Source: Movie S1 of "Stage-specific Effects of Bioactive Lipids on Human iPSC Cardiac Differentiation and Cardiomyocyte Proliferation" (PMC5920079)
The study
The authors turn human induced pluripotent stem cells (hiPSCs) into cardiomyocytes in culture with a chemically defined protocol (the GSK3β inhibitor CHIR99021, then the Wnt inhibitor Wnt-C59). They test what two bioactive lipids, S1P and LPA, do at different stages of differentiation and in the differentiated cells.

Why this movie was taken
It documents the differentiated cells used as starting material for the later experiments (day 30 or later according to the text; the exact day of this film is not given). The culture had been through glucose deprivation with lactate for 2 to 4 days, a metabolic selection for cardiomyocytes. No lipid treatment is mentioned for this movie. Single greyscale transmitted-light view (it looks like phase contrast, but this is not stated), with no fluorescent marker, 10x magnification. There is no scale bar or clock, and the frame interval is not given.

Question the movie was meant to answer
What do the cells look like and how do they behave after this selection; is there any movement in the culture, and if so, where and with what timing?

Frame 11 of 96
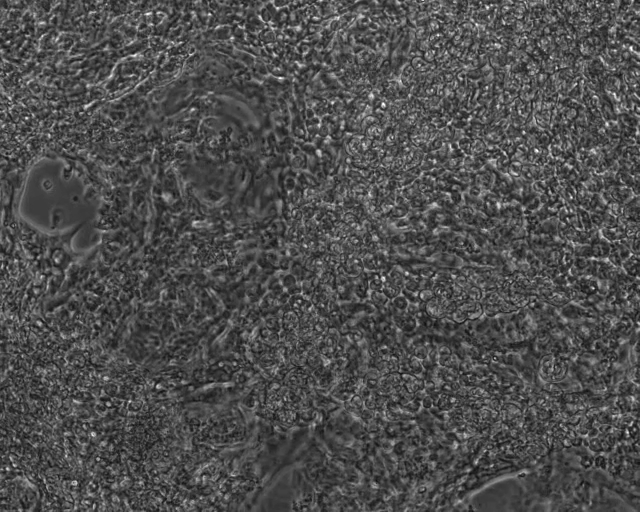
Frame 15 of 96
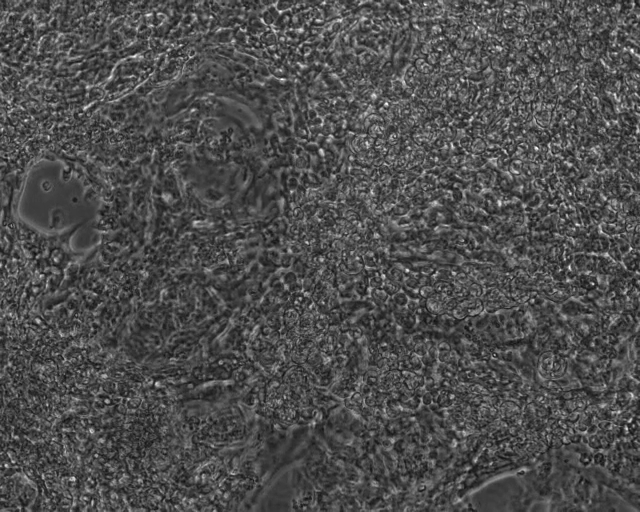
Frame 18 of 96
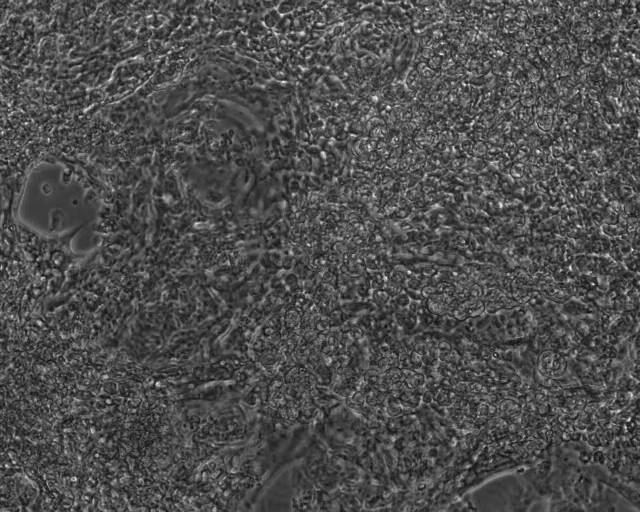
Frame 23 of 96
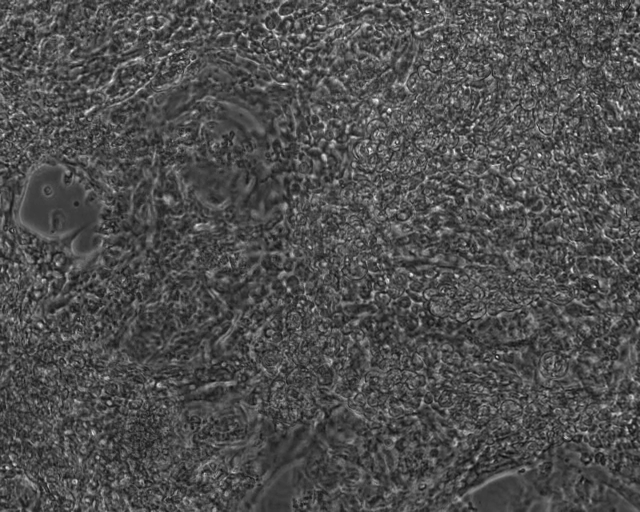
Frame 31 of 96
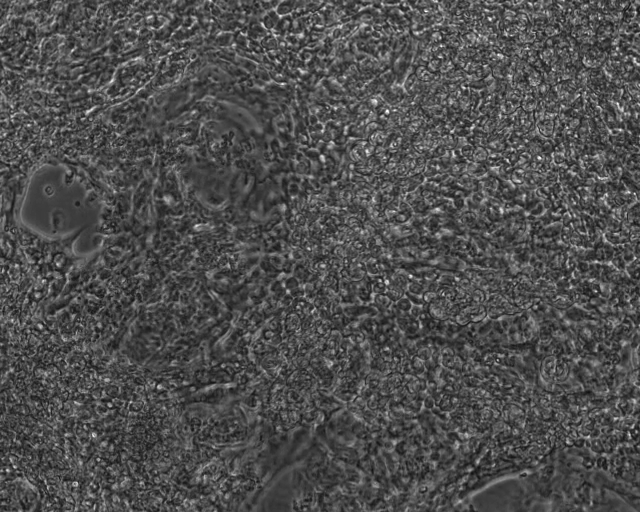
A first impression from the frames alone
Amplitude loss and delay grow together down the sheet, as in a damped mechanical wave. Seen (positions tracked in the notes): in all three beats the farthest packed cells turn at about frames 12, 45 and 78, the strand about 2 frames later, the scalloped patch 3-4 and the lower gap's rim about 6, while amplitude falls from about one small cell's width to about a third to half. Established: an elastic sheet on purely elastic anchorage loses amplitude without delay, whereas an elastic sheet dragged over a viscous layer loses amplitude and gains phase lag together. Inference: 6 of about 33 frames is about 1.1 radians, and the simplest drag-limited model then predicts an amplitude near exp(-1.1), about one third, close to what is seen. The delay could therefore be passive load transfer and need not be slow conduction. The agreement is rough: the waveform is not sinusoidal, boundaries are ignored, and active shortening along the way would alter both quantities.

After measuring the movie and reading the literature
Beat delay looks active, not simply dragged
In one beating sheet of human heart cells, each of three beats crosses the field as a narrow band of local shortening that stays sharp over most of the way, so the growing delay is better explained by a travelling active contraction than by one distant tug fading through sticky tissue, although no calcium or voltage was recorded to prove it.

The film shows one dense sheet of human stem-cell-derived heart cells beating three times. I tracked small patches over the field. The first reader's description holds: on the right, vertical motion turns at frames 12, 45 and 78 at the top and almost seven frames later near the lower gap in all three beats, while travel falls from 12.6 to 6.0 pixels. The beat-frequency motion is smaller at the bottom than at the top in 50 of 50 columns.

What cannot be settled comes first. No calcium or voltage was recorded and there is no second culture, so active shortening is inferred from motion.

The proposed explanation, a tug from above fading through sticky tissue, predicts that log-amplitude and phase fall with equal slope. The measured slope is about a third of that or less. I then let stiffness and drag vary down the sheet and gave a passive model the measured motion at both ends. It reproduces 99-99.7% of displacement, so displacement alone does not decide. Its strain is wrong: in the lower sheet its shortening pulse is wider than the real one in five of five column bands, and it misses 9-35% of the strain-rate, against 0.1% for a synthetic uneven passive sheet and 22% for a synthetic active wave.

The real strain is a narrow band sweeping down at about 72 pixels per frame in all three beats, with tissue on both sides moving towards it. Shortening in the middle third is at least as strong as above in 34 of 50 columns, though in the lowest part in only 21 of 50.

The best reading is a travelling active contraction that also pulls on passive tissue, at about 80%. Evidence against it is real: the right-hand band, nearest the reader's path, fits the passive model best, and its waveform smooths downward much as drag predicts. Near the lower gap, turning is more than one frame later than the local front in 117 of 175, 92 of 169 and 102 of 181 clear patches, so part of the rim's delay may be passive. A two-dimensional uneven sheet was not modelled. Electrical triggering and relay by stretch are both untested.

The paper uses the movie only to show beating cells; all five figures and its motion figure S3 lack any timing map. Contraction waves in such sheets are already described (PMC7511828), and strain propagation has been mapped by image correlation (PMC6895104). Absolute speed is unknown without a clock or scale.

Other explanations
1) Purely passive drag-limited transfer (about 8%). FOR: the AGAINST list above, chiefly displacement on the right. AGAINST: slope a third or less of that required, sharp strain in 5 of 5 bands, poor strain-rate fit in 4 of 5. Not tested: uneven stiffness in two dimensions, or a richer viscoelastic law; the fits were one-dimensional with seven knots and limited iterations.
2) Active wave plus passive lag near the lower gap: part of the favoured picture, about 60% there. Below y 390 turning is more than 1 frame later than the local front in 117 of 175, 92 of 169 and 102 of 181 clear patches (three beats), and 1-3 frames later on band averages. Fewer than half the patches there are clear, and edge windows may bias them.
3) Active wave relayed by stretch rather than electrically (about 10%, inside the 80%). Stretch precedes the front in most bands, but any active front pulls on tissue ahead; not separable here.
4) Re-entry or a pacemaker outside the field: cannot tell.
5) Drift, rolling shutter or spliced frames: excluded or too small.

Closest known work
NEAREST, PMC7511828 (opened, passages): hiPSC-CM sheets by phase-contrast motion vectors plus field potentials; excitation propagates, contraction and relaxation waves spread from paced sites, passive stretch is suggested, conduction 0.19-0.23 m/s when paced. SAME: label-free contraction waves in such sheets. DIFFERS: no amplitude-against-phase test in the passages read; spontaneous contraction there began at several sites.
PMC6895104 (opened, passages): image-correlation displacement, strain and propagation in beating cardiomyocytes. SAME: approach and mechanical propagation. DIFFERS: no passive-wave test in passages read.
PMC9299844 (opened, passages): on rigid substrates stronger cells stretch weaker neighbours. DIFFERS: not a travelling front.
PMC7031392 (opened, passages) and PMC7070090 (opened, one passage): circulating waves in hiPSC-CM rings.
PMC11458432 (opened, passages): wave conduction on soft and rigid substrates, by calcium.
PMC12143780 (abstract only): passive extending wave in skeletal muscle, faster than the action potential.
LEFT AS NEW: only the test of drag against active shortening in this one film, a method detail rather than a biological finding.

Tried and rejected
My first draft leaned on three points that I have narrowed. (1) Turning time matching the local front: within 1 frame in 714 of 862, 740 of 883 and 752 of 872 clear patches at y 90-390 (three beats), out of 1,250 patches there; in 58 of 175, 77 of 169 and 79 of 181 below y 390. I did not measure this in a passive synthetic, so it describes the motion and does not prove activity. (2) Upward speed nearly doubling down the left edge, 0.58 to 1.13 px/frame: seen in 1 of 4 bands measured; the other three do not rise overall, and a pull from below or from the side could contribute. (3) The low R2 of the uniform passive equation (up to 0.24 in one sub-region): it depends on noisy second derivatives and a uniform sheet, so the uneven-sheet fit replaces it as main evidence. The rendered synthetic used one band's top drive, one lag and vertical motion only.
Higher-harmonic amplitude rises (over 10% in 28 of 50 columns for H2, 45 of 50 for H3) are not relied on, as weak harmonics are noisier. Displacement harmonics were equivocal. Front timing at x 120-240 is unreliable because strain is weak. Searches for stretch-relayed waves and slow conduction gave no direct match.

